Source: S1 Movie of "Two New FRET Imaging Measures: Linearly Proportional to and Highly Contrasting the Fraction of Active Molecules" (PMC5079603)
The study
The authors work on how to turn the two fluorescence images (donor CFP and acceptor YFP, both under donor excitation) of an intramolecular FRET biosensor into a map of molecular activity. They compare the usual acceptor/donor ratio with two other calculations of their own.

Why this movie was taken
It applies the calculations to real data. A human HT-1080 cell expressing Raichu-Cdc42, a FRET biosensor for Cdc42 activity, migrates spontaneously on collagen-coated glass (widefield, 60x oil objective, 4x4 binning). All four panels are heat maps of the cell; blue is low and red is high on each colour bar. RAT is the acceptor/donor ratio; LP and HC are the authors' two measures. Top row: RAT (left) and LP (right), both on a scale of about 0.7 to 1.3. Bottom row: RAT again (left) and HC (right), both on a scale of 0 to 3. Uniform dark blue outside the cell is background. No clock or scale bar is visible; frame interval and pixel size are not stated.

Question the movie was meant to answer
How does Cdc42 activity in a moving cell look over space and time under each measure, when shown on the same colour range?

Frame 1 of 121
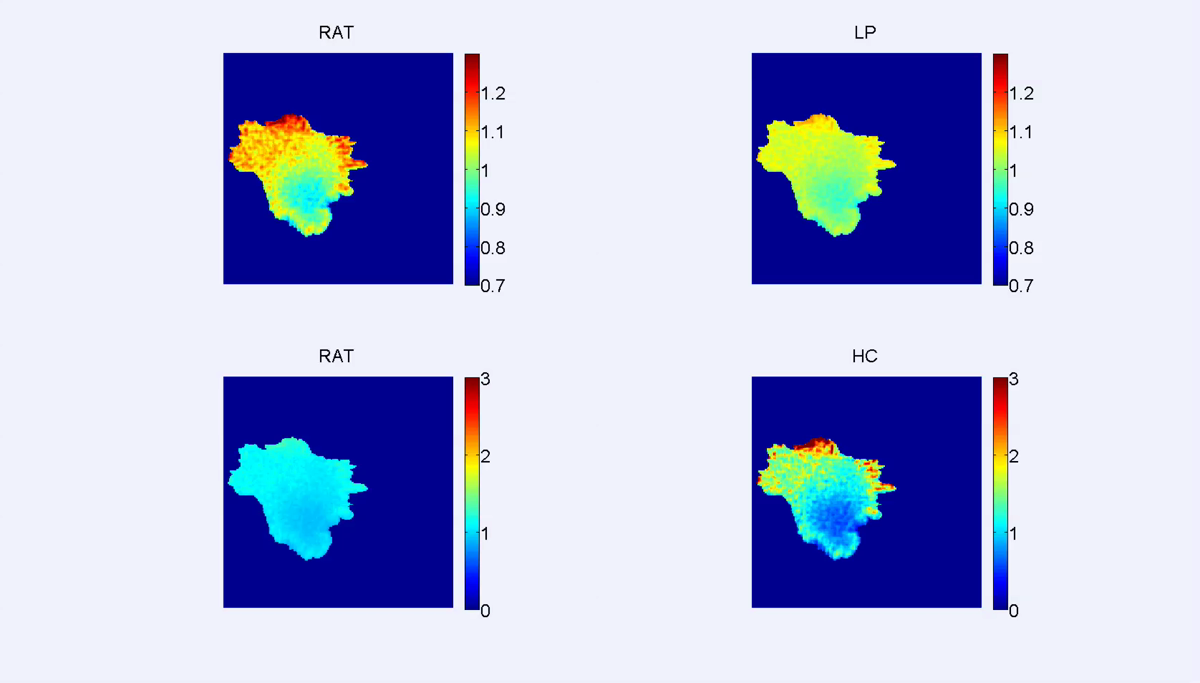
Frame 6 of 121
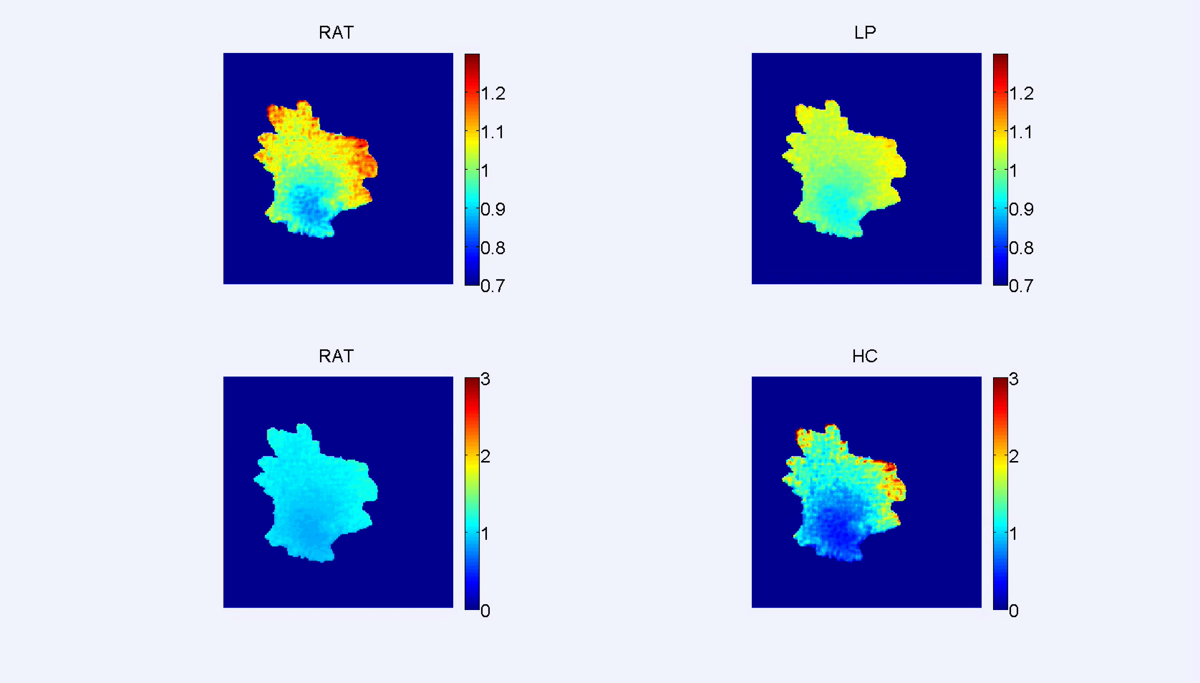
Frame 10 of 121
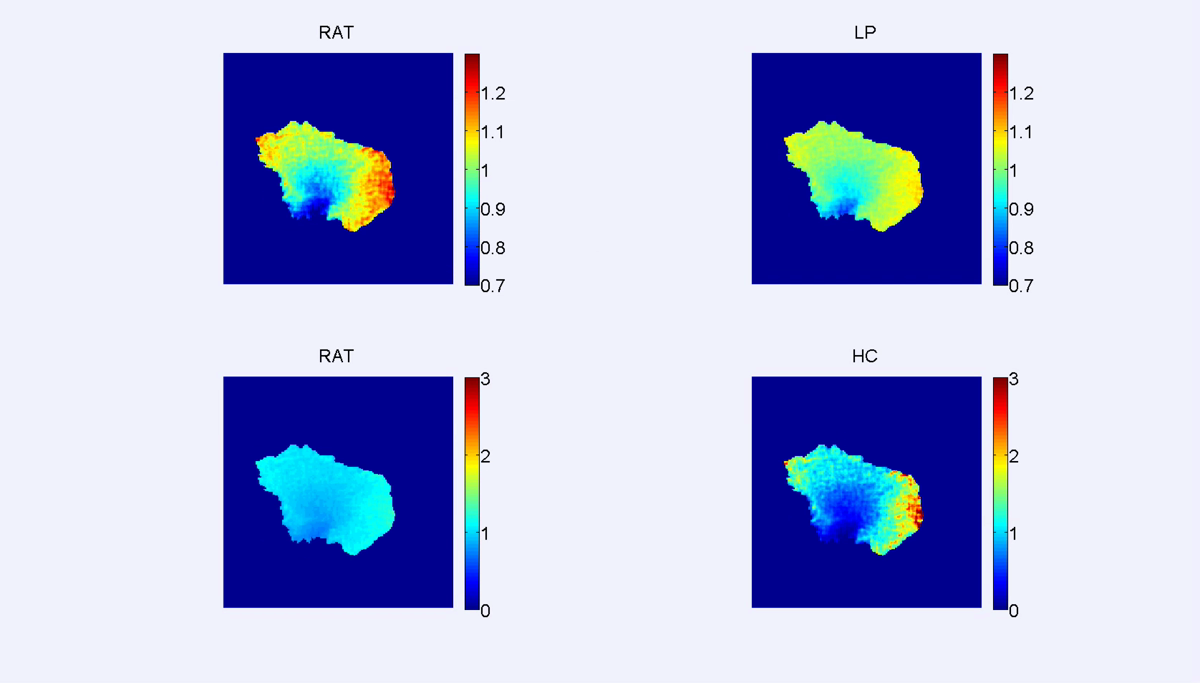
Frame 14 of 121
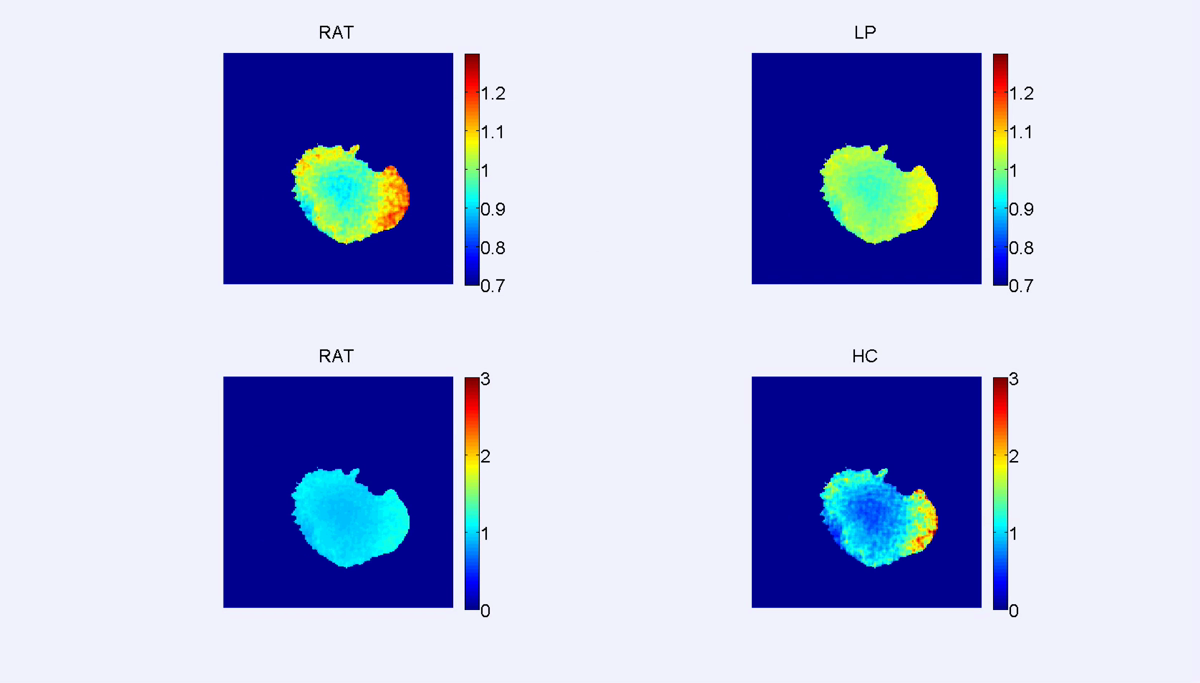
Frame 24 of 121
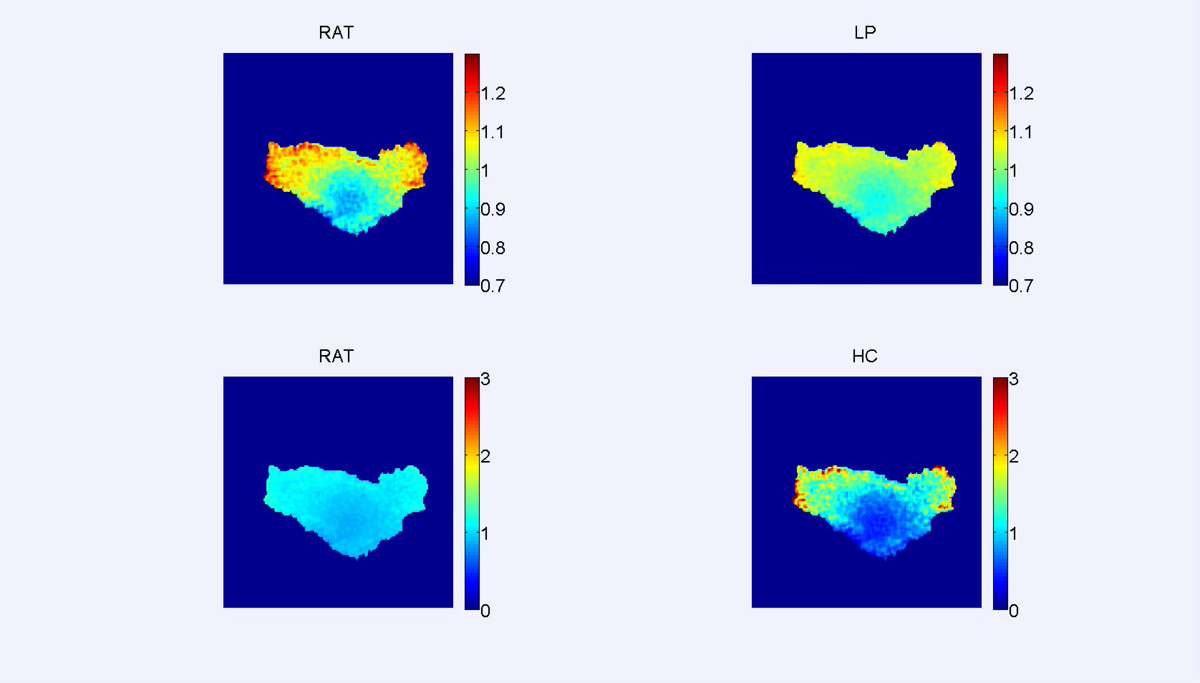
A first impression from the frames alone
The Cdc42-active front may circulate around the cell in one rotational sense for about four to five turns, rather than reversing at random. Seen: in the sampled frames the dominant active edge usually passes to the neighbouring margin on the same rotational side, clockwise as displayed. It runs from upper left/top (1-4) to right (6-14), then a lower lobe with a left corner (18-24), left/top (25-31), upper right (38-41), right and lower right (42-45), and lower margin with left flank (48-49). It continues to left (52-55), upper left (57), upper right (59-60), right (62-64), lower right and lower margin (66-69), left (73) and upper left (76). After a jump it goes right (79-83), right plus lower margin (86-87), lower left (90-93), upper left (97-100), top (101-103), right (107-111) and lower left (114-117). My notes called these separate reversals and handovers. Inference: many may be one lateral wave of Cdc42 activation and protrusion, with refractory, contracting edge behind it. Lateral protrusion waves and excitable actin/GTPase waves are known in other cells. Repeated same-handed circulation of Cdc42 activity in a spontaneously migrating HT-1080 cell is not explained by the background. Two active fronts coexist at 18-24 and 45-49, the 76-79 step looks like a jump to the opposite side, and 117-121 moves the other way, so this is not a perfect rotor.

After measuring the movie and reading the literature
Active cell edge sweeps clockwise, but not steadily
In one crawling cancer cell, the edge region with high Cdc42 signal slid sideways mostly clockwise during the middle half of the movie, adding up to about one turn of continuous motion joined by handovers to new fronts, not one wave circling four or five times.

A crawling HT-1080 cell keeps changing the side from which it protrudes. The first reader proposed that its Cdc42-active edge circulates clockwise four to five times. I rebuilt the ratio from the colour bar and made kymographs from all 121 frames.

The part against the claim comes first. There is one cell and no other movie, so handedness cannot be tested in a second cell. Tests against persistent movement with no preferred sense disagree: p about 0.02 for an autoregressive walk, 0.08-0.21 for phase-randomised surrogates, and 0.0003-0.25 for block sign flips depending on block length. Over the whole movie only 4 of 10 patches of high signal move clockwise; 4 stay in place and 2 go the other way.

What is seen is a clockwise tendency in the middle. In frames 44-108, 4 of 5 patches slide clockwise at 5-10 degrees per frame, most plainly from left over the top to the right at 47-67. Edge movement does the same. The cell does not turn as a body, since its outline stays put while the Cdc42 pattern shifts. Cdc42 trails edge advance by one or two frames. Before frame 43 the fronts mostly stay where they are; the last patch, 113-121, runs counter-clockwise.

The turn count does not survive. The dominant angle of the signal turns 3.5 times net, but three-fifths of that is gained when the cell is barely polarised and one front is fading as another appears. There the direction is ambiguous: in the outermost pixels the total is 1.5 turns, and along the contour 2.5. A measure of continuous movement, checked on a synthetic rotor, gives 1.15 turns for RAT, 0.86 along the contour and 0.67 for the moving edge. LP and HC agree but come from the same two images.

The best account is sideways spread of protrusion with Cdc42 following, interrupted by handovers. Simulated patches flashing in place never matched it (0 of 300). This supports sideways motion, not a fixed sense. Whether an excitable wave or a refractory edge drives it is untested.

The source paper does not discuss it: Fig 4 shows one snapshot and Figs 1-3 show no cell; S1 Fig could not be opened. The same group already reported wave-like lateral protrusion in randomly migrating HT-1080 cells (PMC4669460), and edge change preceding Cdc42 activity (PMC2573959). What is left is a possible memory of direction across successive fronts, suggested by one cell and not shown. Many cells, scored blind, would be needed.

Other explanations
(1) One continuous rotating wave, 4-5 turns: for, phase runs clockwise in 97% of steps from 29 to 116; against, static patches in 1-43, coexisting fronts, continuous motion of only 0.6-1.15 turns, count set by jumps at low polarity, two reversals. About 5%. (2) Directional memory, one sense kept across successive fronts: for, 4 of 5 patches in 44-108, AR1 p 0.02; against, 4 of 10 patches overall, 4 of 6 moving ones, surrogate p 0.08-0.21, window chosen after viewing. About 15%; cannot be excluded. (3) Patches rising and falling only in place: rejected for 47-108 (0 of 300), but it describes most of 1-43. (4) Whole body turning: against, outline shift 0 to +5 deg while Cdc42 shifts -5 to -45. Under 5%. (5) Optical artefact: uneven light or channel misalignment would fix the pattern in the image frame; movement between the 200-400 ms CFP and FRET exposures could raise the ratio at advancing edges, but the pattern persists 12-25 px inside the edge (-3.55 turns) and edge motion itself sweeps clockwise in 44-108. Under 5% as cause of the movement; a contribution of cell thickness to ratio contrast is untested, as raw channels are unavailable.

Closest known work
Nearest: PMC4669460 (Yamao 2015, opened in passages). Same: HT-1080 cells, Raichu-Cdc42, collagen, same imaging method; reports that in cells migrating randomly back and forth local protrusion propagates laterally in a wave-like pattern, and that Cdc42/Rac1 activation triggers laterally propagating protrusion. Differs: response function constrained to be left-right symmetric; no net sense of rotation or memory across fronts in the passages read. Its movies could not be opened; this cell may be among its cells. Left as new: only a same-handed run of successive sweeps in one cell, not shown to exceed chance. PMC2573959 (Tsukada 2008, opened in passages): HT1080 Raichu Rac1/Cdc42/RhoA; edge change precedes Cdc42/Rac1 activity, as here; no rotation in passages read. PMC7380942 (Bolado-Carrancio 2020, word search only): RhoA/Rac1 waves in migrating cells; nothing relevant for rotat, lateral, spiral. PMC7929972 (Liu 2021, opened in passages): GTPase-actin models with spiral waves in static and deforming cells; theory. Not opened, listing only: PMC3305346 (Dictyostelium curvature waves), PMC6799977 (wave model of migration modes). Rotating lamellipodial waves in other cell types are recalled from memory and were not retrieved: a lead, not a test.

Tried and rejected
Four-to-five turns: rejected; phase gives 1.5-3.7 by definition, continuous drift 0.67-1.15. HC or LP as independent confirmation: rejected, same images. Whole-body rotation: rejected. In-place patches as full account: rejected for 47-108. Two-armed rotor: second mode goes the other way. Independent-step sign-flip null (p about 0): too lenient, steps are autocorrelated (0.65 at lag 1). My first tally of mobile patches left out 80-84 through a size filter; corrected in a check. Ten literature searches, several returning unrelated work.

